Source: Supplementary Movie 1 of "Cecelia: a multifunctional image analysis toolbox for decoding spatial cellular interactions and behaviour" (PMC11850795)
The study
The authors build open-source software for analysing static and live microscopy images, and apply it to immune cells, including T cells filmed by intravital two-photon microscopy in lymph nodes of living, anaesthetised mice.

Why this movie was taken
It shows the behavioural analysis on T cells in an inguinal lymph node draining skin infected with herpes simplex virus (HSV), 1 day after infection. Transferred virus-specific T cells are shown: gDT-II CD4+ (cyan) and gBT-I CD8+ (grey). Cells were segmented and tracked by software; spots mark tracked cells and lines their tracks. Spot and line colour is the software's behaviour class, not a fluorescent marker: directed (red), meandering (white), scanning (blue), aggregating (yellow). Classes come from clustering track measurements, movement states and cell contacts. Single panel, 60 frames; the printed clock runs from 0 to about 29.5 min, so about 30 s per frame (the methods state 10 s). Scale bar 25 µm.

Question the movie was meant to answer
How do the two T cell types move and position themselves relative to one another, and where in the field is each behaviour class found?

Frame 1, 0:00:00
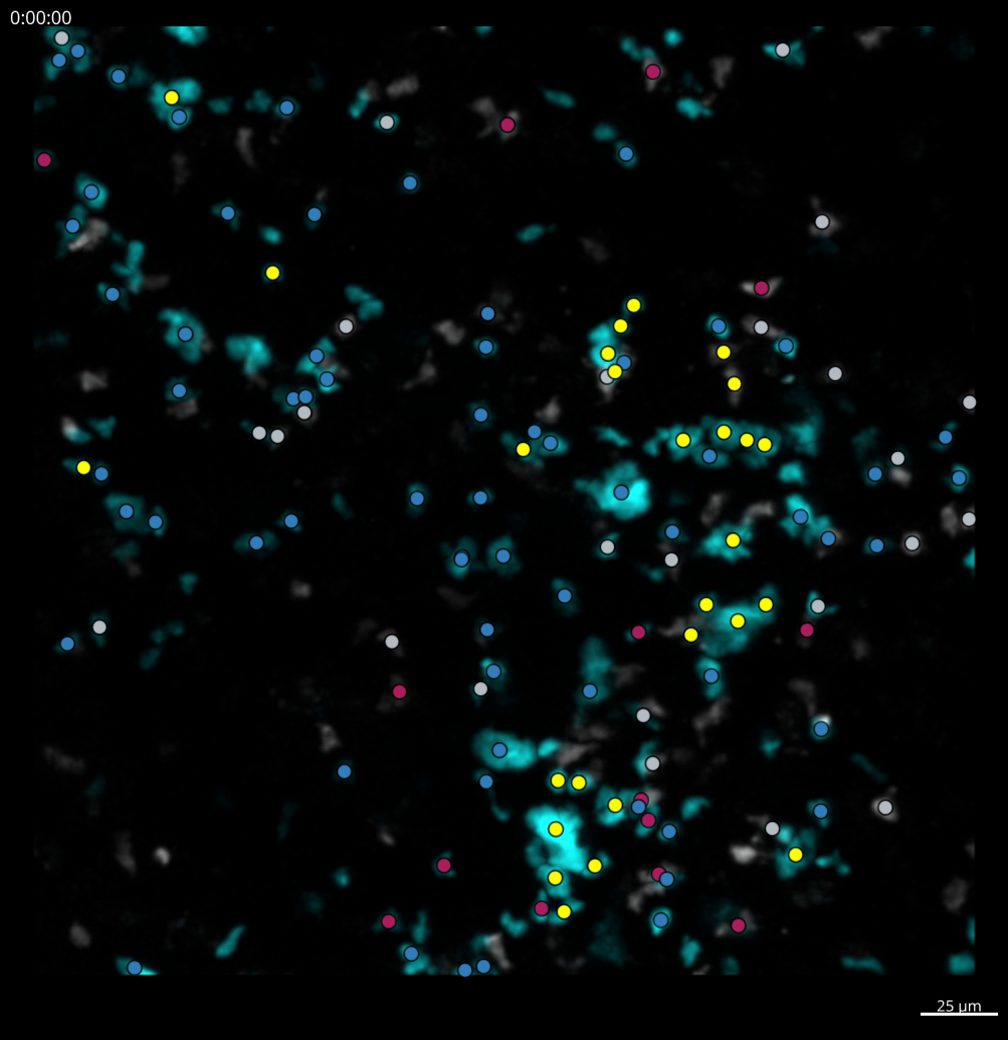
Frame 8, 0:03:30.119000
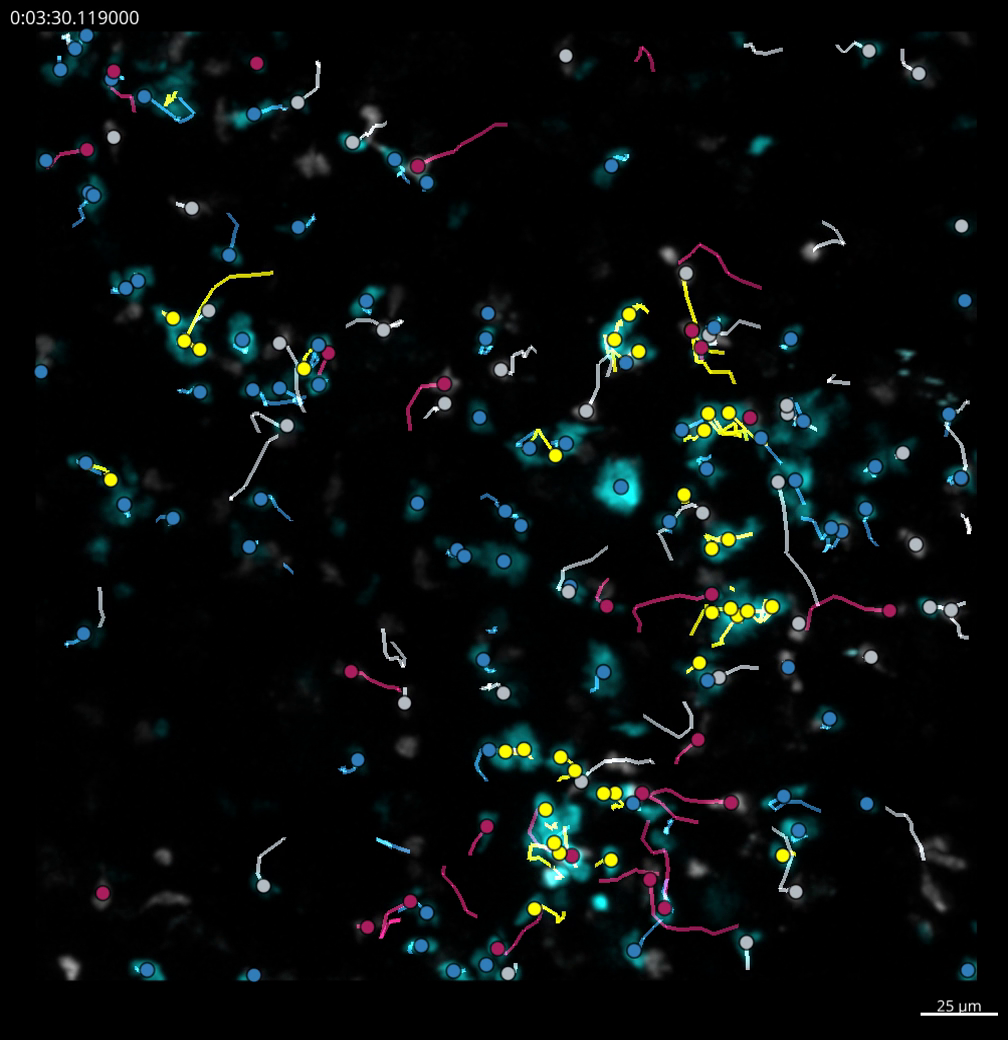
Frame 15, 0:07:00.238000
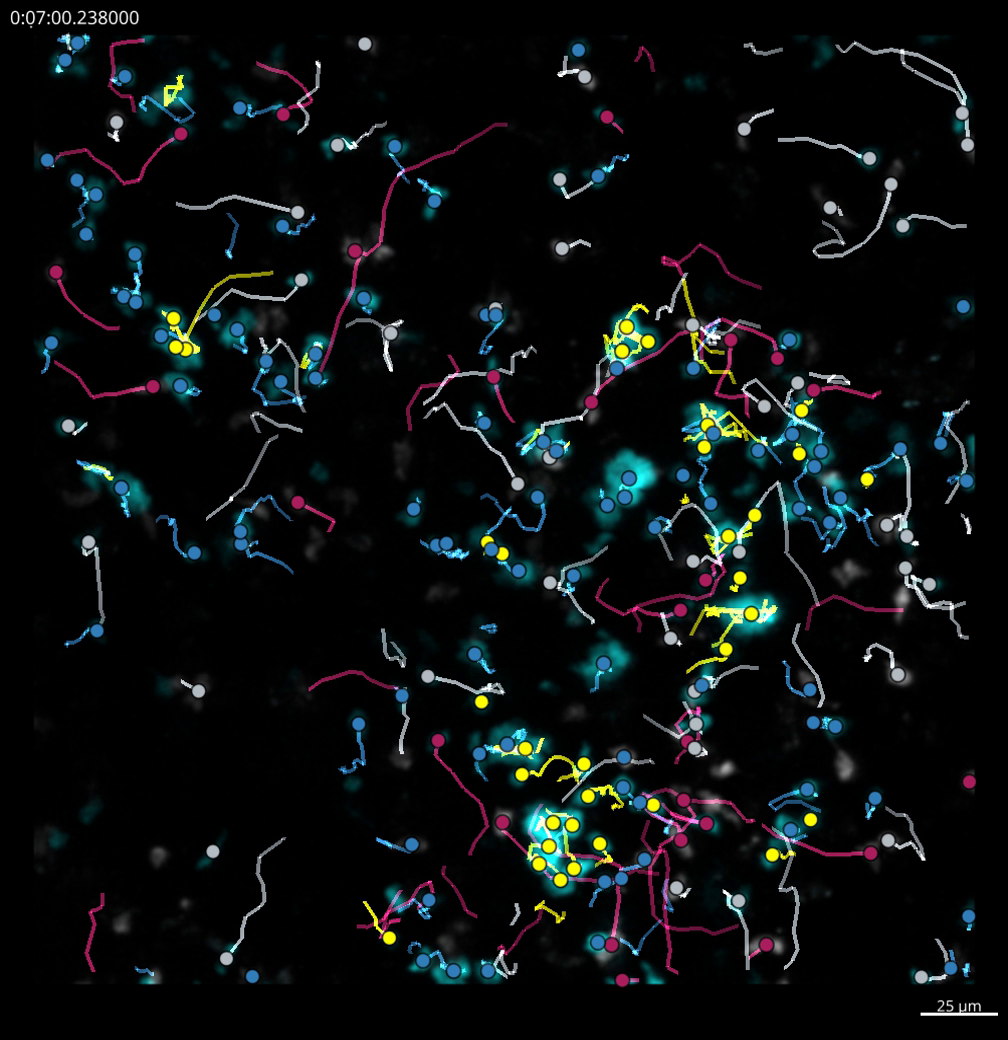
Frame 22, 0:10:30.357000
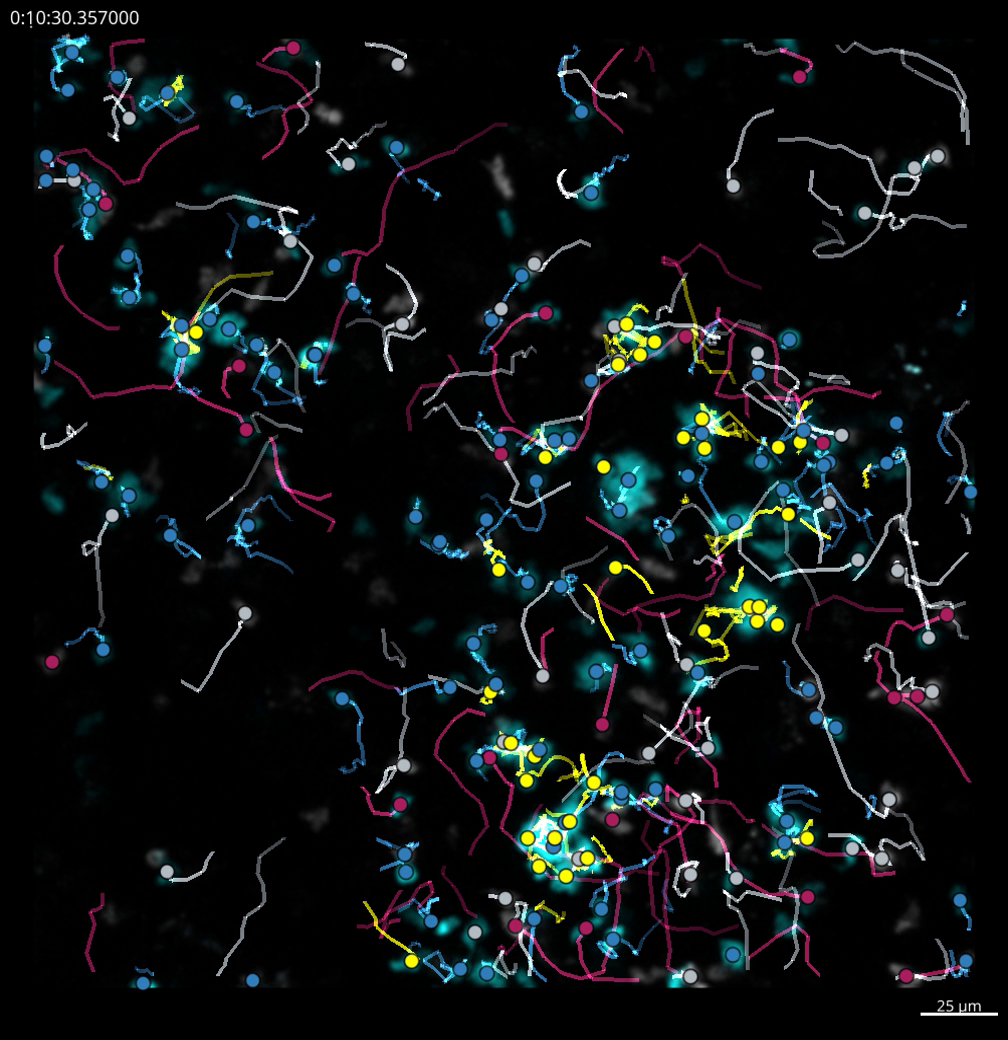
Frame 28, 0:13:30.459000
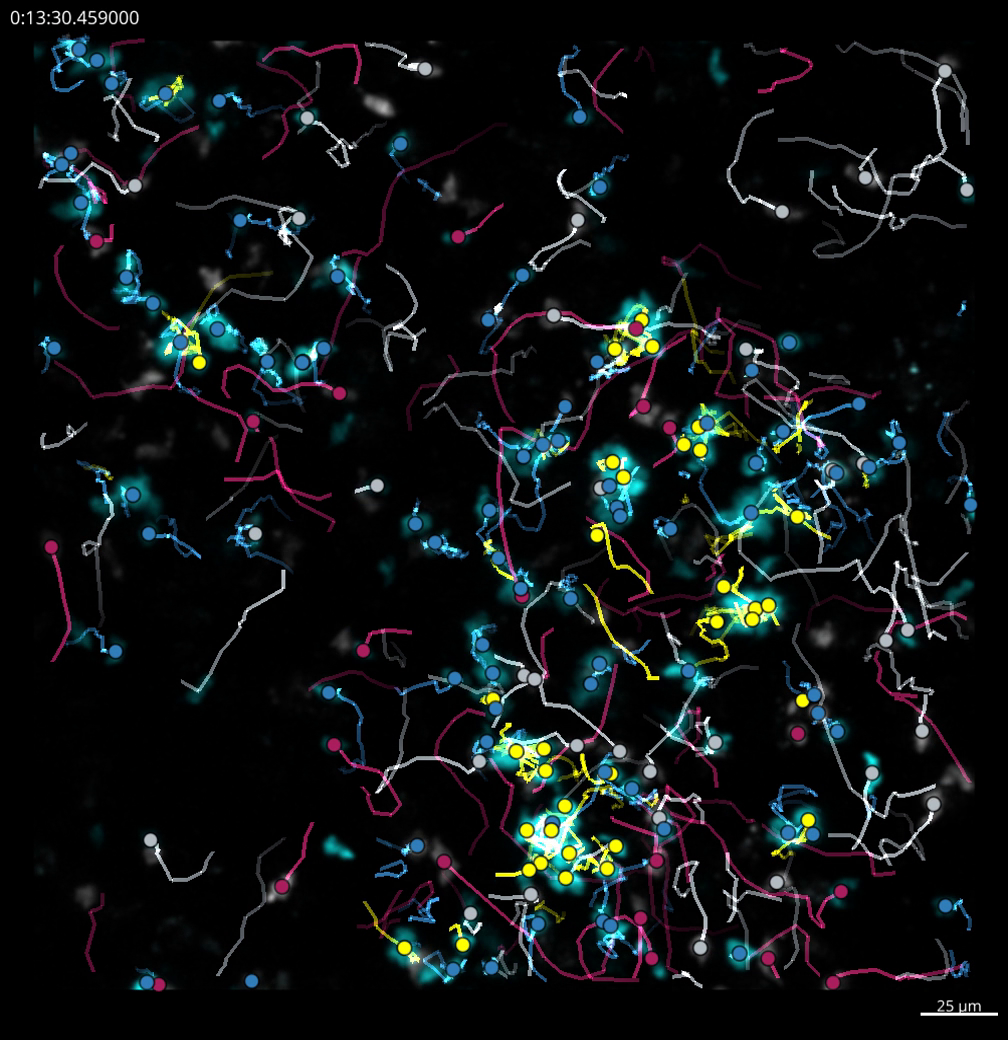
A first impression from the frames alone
One mass goes from a single compact object to many-labelled and then dispersed. For several minutes this body carries essentially one central scanning spot although it is too large for one T cell. It then gains scanning and aggregating spots from about 8–13 min and loses its dense core from about 24 min. Biologically this could be a whole engagement cycle: tight packing, loosening and departure. The early scanning label may instead arise because the software treated the whole cluster as one cell without close neighbours. The label change would then mark the first detectable loosening, more than 10 min before the visible dispersal.

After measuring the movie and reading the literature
Helper T cell clump swells, then spreads apart
In one film of a virus-draining lymph node, one dense clump of helper T cells grew for about ten minutes, then spread and lost its bright core after about 24 minutes, while its changing software labels probably reflect how the clump was cut into cells rather than an early sign of break-up.

What cannot be tested comes first: there is one movie, one mass, no depth data, no antigen-presenting cells, no calcium signal and no segmentation masks. Causes below are inferred.

At 1 day after HSV skin infection, virus-specific CD4 T cells gather into clumps in the draining node. Does one dense clump go through packing, loosening and departure, and do software labels announce the loosening early?

The mass is real and too large for one cell: 164-228 µm2 in the first eight frames, against medians of 54-93 µm2 for one-spot objects. It carries one 'scanning' spot in 8 of 8 frames to 3.5 min, a second at 4.0 min and the first 'aggregating' spot at 9.0 min. The reader's time for the first added spot was late.

The early-warning idea is not supported. Spot colour changed in 0 of 1,396 isolated links, but only 8 lie in this mass; looser tests give 0 of 29 and 0 of 81 there, and a few apparent switches in crowds (26 of 1,457), where neighbours can be confused. Colour therefore most likely belongs to a track, and new tracks began. As they began, the mass grew to 268-320 µm2 and its core stayed equally bright in 8 of 8 bins. That is enlargement, by arrival of cells or by cells entering the imaged depth. The reader's own alternative, a cluster outlined as one cell, is likely. Spots also blink on and off in another bright body that stays together, and spot numbers across the field rise early.

One result goes the other way. The only other body with a one-to-many history shrank from 186 to 130 µm2 before it gained spots and dimmed over the next minutes. There, added spots did accompany loosening, though they followed its start. Two bodies cannot settle the question.

The late change is in the pixels. Signal around the mass rises from about 16.5 min and a body separates to the lower right. From about 24 min the core falls by half: 191, 164, 112, 90 in the blue channel, which overlaid lines can only raise. The ratio is 0.56, against 0.63-1.34 in 12 other clusters, but one of them reached 0.56 in another window and four neighbours dimmed to 0.63-0.80. A local depth shift remains possible; whether total signal was conserved cannot be judged.

The paper reports CD4 aggregation but follows no single cluster. Arrest and release of T cells are known on a scale of hours. What is left is one described cluster, and a caution for this movie: 'scanning' and 'aggregating' counts in dense clumps may depend on how the clump is cut.

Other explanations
Added spots as an early sign of loosening: about 15%. Against: in this mass spots were added while it grew with its core unchanged (8 of 8 bins). For: the one other body with a one-to-many spot history, at (513,750), shrank from 186 to 130 µm2 over frames 1-5 BEFORE gaining spots at frame 6, held 123-145 in frames 6-10, and its core dimmed over 10 min (median 122 to 92). My earlier statement that such changes occur elsewhere without break-up holds only for the blinking third body. Two bodies cannot settle it.
Depth drift or local tissue shift for the late dimming: about 30%. For: middle-region cyan p90 fell from 160-163 to 113 then 100 while the bottom region stayed 151-154; four neighbours dimmed; y registration moved about 14 px. Against: spreading first; grey CD8 p90 in the same region 52, 82, 63, too noisy to decide.
New cells versus cells entering the imaged depth as the reason for enlargement: cannot be separated.
Overlay occlusion as whole cause of dimming: rejected. Global bleaching as sole cause: rejected, other masses hold or brighten.
Full engagement cycle with signalling and departure: below 10%, no APC or calcium channel. Dye-loaded phagocyte: about 5%, knobbly outline and splitting argue against it.

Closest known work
PMC11850795 (source, opened): same cells, same aggregation at 1 day; does not follow one cluster in time.
PMC6743022 (passages opened): nearest other paper opened. CD4 and CD8 T cells in virus-reactive lymph nodes, occasional clusters at 72 h; summarises three phases with contacts of 8-20 h and detachment after about 20 h. Same: arrest, clustering and later release as known behaviours. Differs: LCMV; the passages read do not follow one cluster through break-up. Left as new: one description (n = 1) of a CD4 cluster enlarging and then spreading within half an hour.
PMC4133397 (passages opened): HSV skin infection, gBT-I effectors swarming round infected cells in skin; other tissue, other cell type.
PMC2700268 (opened): keyword search gave no match.
PMC6682365 (abstract only): stable CD4-DC contacts dispensable for proliferation.
PMC7723299 (abstract only): touching cells are hard to segment.
The source's reference 3 was not found by search.

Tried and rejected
Inpainted cyan sums as a late measure: overlays mask up to 95% of core pixels; replaced by a blue-channel upper bound. Yellow-line pixels as a cyan read-out: r 0.82 but biased high. First spot detector missed overlapping spots; replaced in a check and checked by eye, though it still misses or miscounts some. Grey signal as a depth control: too noisy. Claim that one-to-many spot changes elsewhere come without loosening: withdrawn for the body at (513,750) after checks. Two guessed figure names did not exist.

